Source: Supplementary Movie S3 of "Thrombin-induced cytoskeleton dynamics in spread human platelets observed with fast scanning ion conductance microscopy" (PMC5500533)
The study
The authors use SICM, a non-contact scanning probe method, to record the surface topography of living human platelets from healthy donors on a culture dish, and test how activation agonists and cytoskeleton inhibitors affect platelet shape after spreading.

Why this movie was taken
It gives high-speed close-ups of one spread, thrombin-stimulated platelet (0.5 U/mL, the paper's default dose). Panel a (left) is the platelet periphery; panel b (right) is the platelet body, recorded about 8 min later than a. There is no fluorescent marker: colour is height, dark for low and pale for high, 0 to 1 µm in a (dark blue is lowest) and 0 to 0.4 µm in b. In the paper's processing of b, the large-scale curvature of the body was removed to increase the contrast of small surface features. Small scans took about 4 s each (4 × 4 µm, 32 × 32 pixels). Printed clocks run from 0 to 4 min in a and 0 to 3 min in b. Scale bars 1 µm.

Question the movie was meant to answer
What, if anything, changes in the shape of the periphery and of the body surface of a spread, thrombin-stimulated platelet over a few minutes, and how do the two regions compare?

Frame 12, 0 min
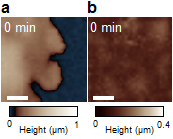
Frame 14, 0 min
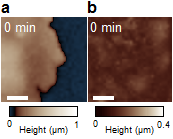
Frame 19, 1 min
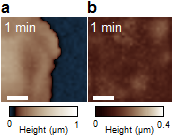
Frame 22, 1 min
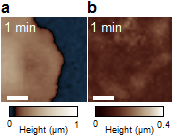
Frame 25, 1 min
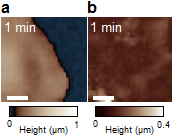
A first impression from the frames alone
Bulges pass one after another along the edge, mostly in one direction, and a new one appears about 2.5-3 µm behind the last. Seen: a lobe (frames 12-17), a second bulge (16-26) and a third (34-43) each move toward the former finger at about 0.07-0.1 µm/s, with advance in front and withdrawal behind. In frames 16 and 34 the new bulge appears while the previous front is about 2.6-3 µm ahead. Frame 12 is an exception, with two lobes about 1.5 µm apart. Known: lateral actin waves circle the edge of other spreading cells. Inference: an excitable branched-actin wave with a refractory zone behind each crest could give both the direction and the spacing. A weakly attached ruffle swinging sideways, or cytoplasm squeezed along the rim, could look similar. Only two clear launches were recorded and the view is 4 µm wide, so no period or wavelength is established.

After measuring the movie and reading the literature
Bulges travel sideways along a platelet's edge
The edge of a thrombin-treated spread platelet carries sideways-moving bulges, as its authors already reported, and the proposed fixed distance between one bulge and the next is not established.

Untested first: nothing here shows actin, so the proposed excitable wave cannot be judged. The spacing test in the other movies is too weak to decide: artificial 3 um trains were recovered only with 0.6 um bulges.

Seen: the flat margin of one thrombin-treated platelet pushes out and pulls back, and the pushes travel. In a plot of edge position against time, 5 of 7 advancing fronts run down the edge at 56-82 nm/s and 2 run up, one fitted at 48 nm/s. The bias within this clip beats time shuffles and symmetric surrogates, and reverses with the movie. Drift is excluded, because mean edge position varies four times less than local position.

The story is less tidy than first written. The second bulge stops for about eight frames near y = 3.1 um, the third stalls mid-view, and the last downward run belongs to a separate bulge that began mid-edge.

The proposed rule is that a new bulge appears 2.5-3 um behind the last. In its favour, 3 of 3 entries at the top had an older crest or front about 2.8-3.1 um ahead. Against it, an older crest sits 2.5-3.2 um away in 22 of 46 frames anyway, and for nine consecutive frames (25-33) that gap stood open with no new bulge. Entries are 30 s and 77 s apart, and 16 of 19 coexisting crest pairs are under 2 um apart. A view only 4 um wide makes a gap near 3 um easy to obtain. I call the rule not established rather than refuted.

Sideways travel exceeds shuffled controls in 8 of 10 other thrombin-treated platelets and not in the single unstimulated one. Direction is mixed: some records lean one way throughout, S5d most clearly, but halves agree in 5 of 10, as chance would give.

The paper reports the core finding. It names these lamellipodium waves, gives 30-100 nm/s from 72 waves on 3 platelets, notes reversals, and finds no preferred direction (Fig. 2). Fig. 1d draws this very episode, about frames 14-23, with one wave following another the same way. Its inhibitor figure shows reduced activity with cytochalasin D and dynein inhibitors but not blebbistatin, which favours actin assembly over contraction, indirectly. Outside it, the nearest paper I opened shows travelling protrusion waves in keratocytes.

What is left as new is small: agreement of direction for a few minutes on one edge of one platelet, which may be chance.

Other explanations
1. Excitable branched-actin wave with a refractory zone. For: separate launches, withdrawal behind crests, 3 of 3 entries with about 2.8-3.1 um gap, actin dependence in the paper. Against: nine frames with the gap open and no launch, entry gaps of 30 and 77 s, crests 1.05 um apart in frames 42-43, a mid-view start. Excitable wave plausible and untested (about 50%); a fixed refractory spacing about 10-15%.
2. Ruffle swinging sideways. For: tall bright rims at frames 38-45, isolated lobes at frame 12. Against: the frame 17-26 front translates 2.3 um with no evident pivot. May explain single episodes, about 15%.
3. Cytoplasm squeezed along the rim. For: cell area in view stays 9.5-10.6 um2. Against: blebbistatin and Y-27632 did not change mean activity (n = 7 platelets each, Fig. 4f); activity is not wave direction, so this is indirect. About 8%.
4. Scan skew, drift or display. Against: fronts persist 5-10 frames, opposing fronts occur, mean edge is steady. Under 2%.
5. Direction agreement by chance on one edge segment. Shuffles reject it for this clip, but only seven fronts (5 down, 2 up) were counted, so it is not excluded as a property of the platelet.

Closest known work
PMC5500533 (opened, source): same movie and same waves, with speed, lifetime, reversals and inhibitors. Left over: spacing/launch timing (not established here) and agreement of direction within one clip.
PMC3086868 (opened at passages): nearest outside paper; keratocytes on high adhesion show travelling protrusion waves along the leading edge, periods 100-400 s. Differs: crawling nucleated cell, adhesion varied, period measured.
PMC3305346 (opened at passages): Dictyostelium boundary waves discussed as an excitable system; faster (about 11 um/min), different cell.
Dobereiner 2006 'Lateral membrane waves constitute a universal dynamic pattern of motile cells': only seen as a reference, not opened. PMC7281675 and PMC4776100 (platelet spreading): search listings only.

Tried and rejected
- Drift, duplicate, reversed and mirror-averaged controls: travel and direction in the clip survive.
- Time autocorrelation of edge change for a period: largest later value 0.16, no period.
- Perimeter autocorrelation for spacing: nothing near 3 um in ten platelets. Positive control with injected 3 um trains: bulges of 0.2 um left it negative, 0.4 um gave -0.05 to 0.06, and only 0.6 um raised it to 0.09-0.18. So this null is not strong evidence against spacing; the argument rests on the geometry counts.
- Fourier direction index on whole perimeters: near zero in most, but S5a 0.29 (sd 0.14), S4a 0.15 (0.13) on 17 frames. It disagrees with the lag-1 asymmetry for S5d, S5c and S6, so I no longer use it as evidence that direction is absent.
- Lag-1 asymmetry against symmetric surrogates: p < 0.05 in 8 of 10, but the two halves have opposite signs in 5 of 10, and quadrants differ within platelets; the surrogates probably understate the spread for a few discrete waves. Sampling at 17-26 s, and 16 steps in seven records.

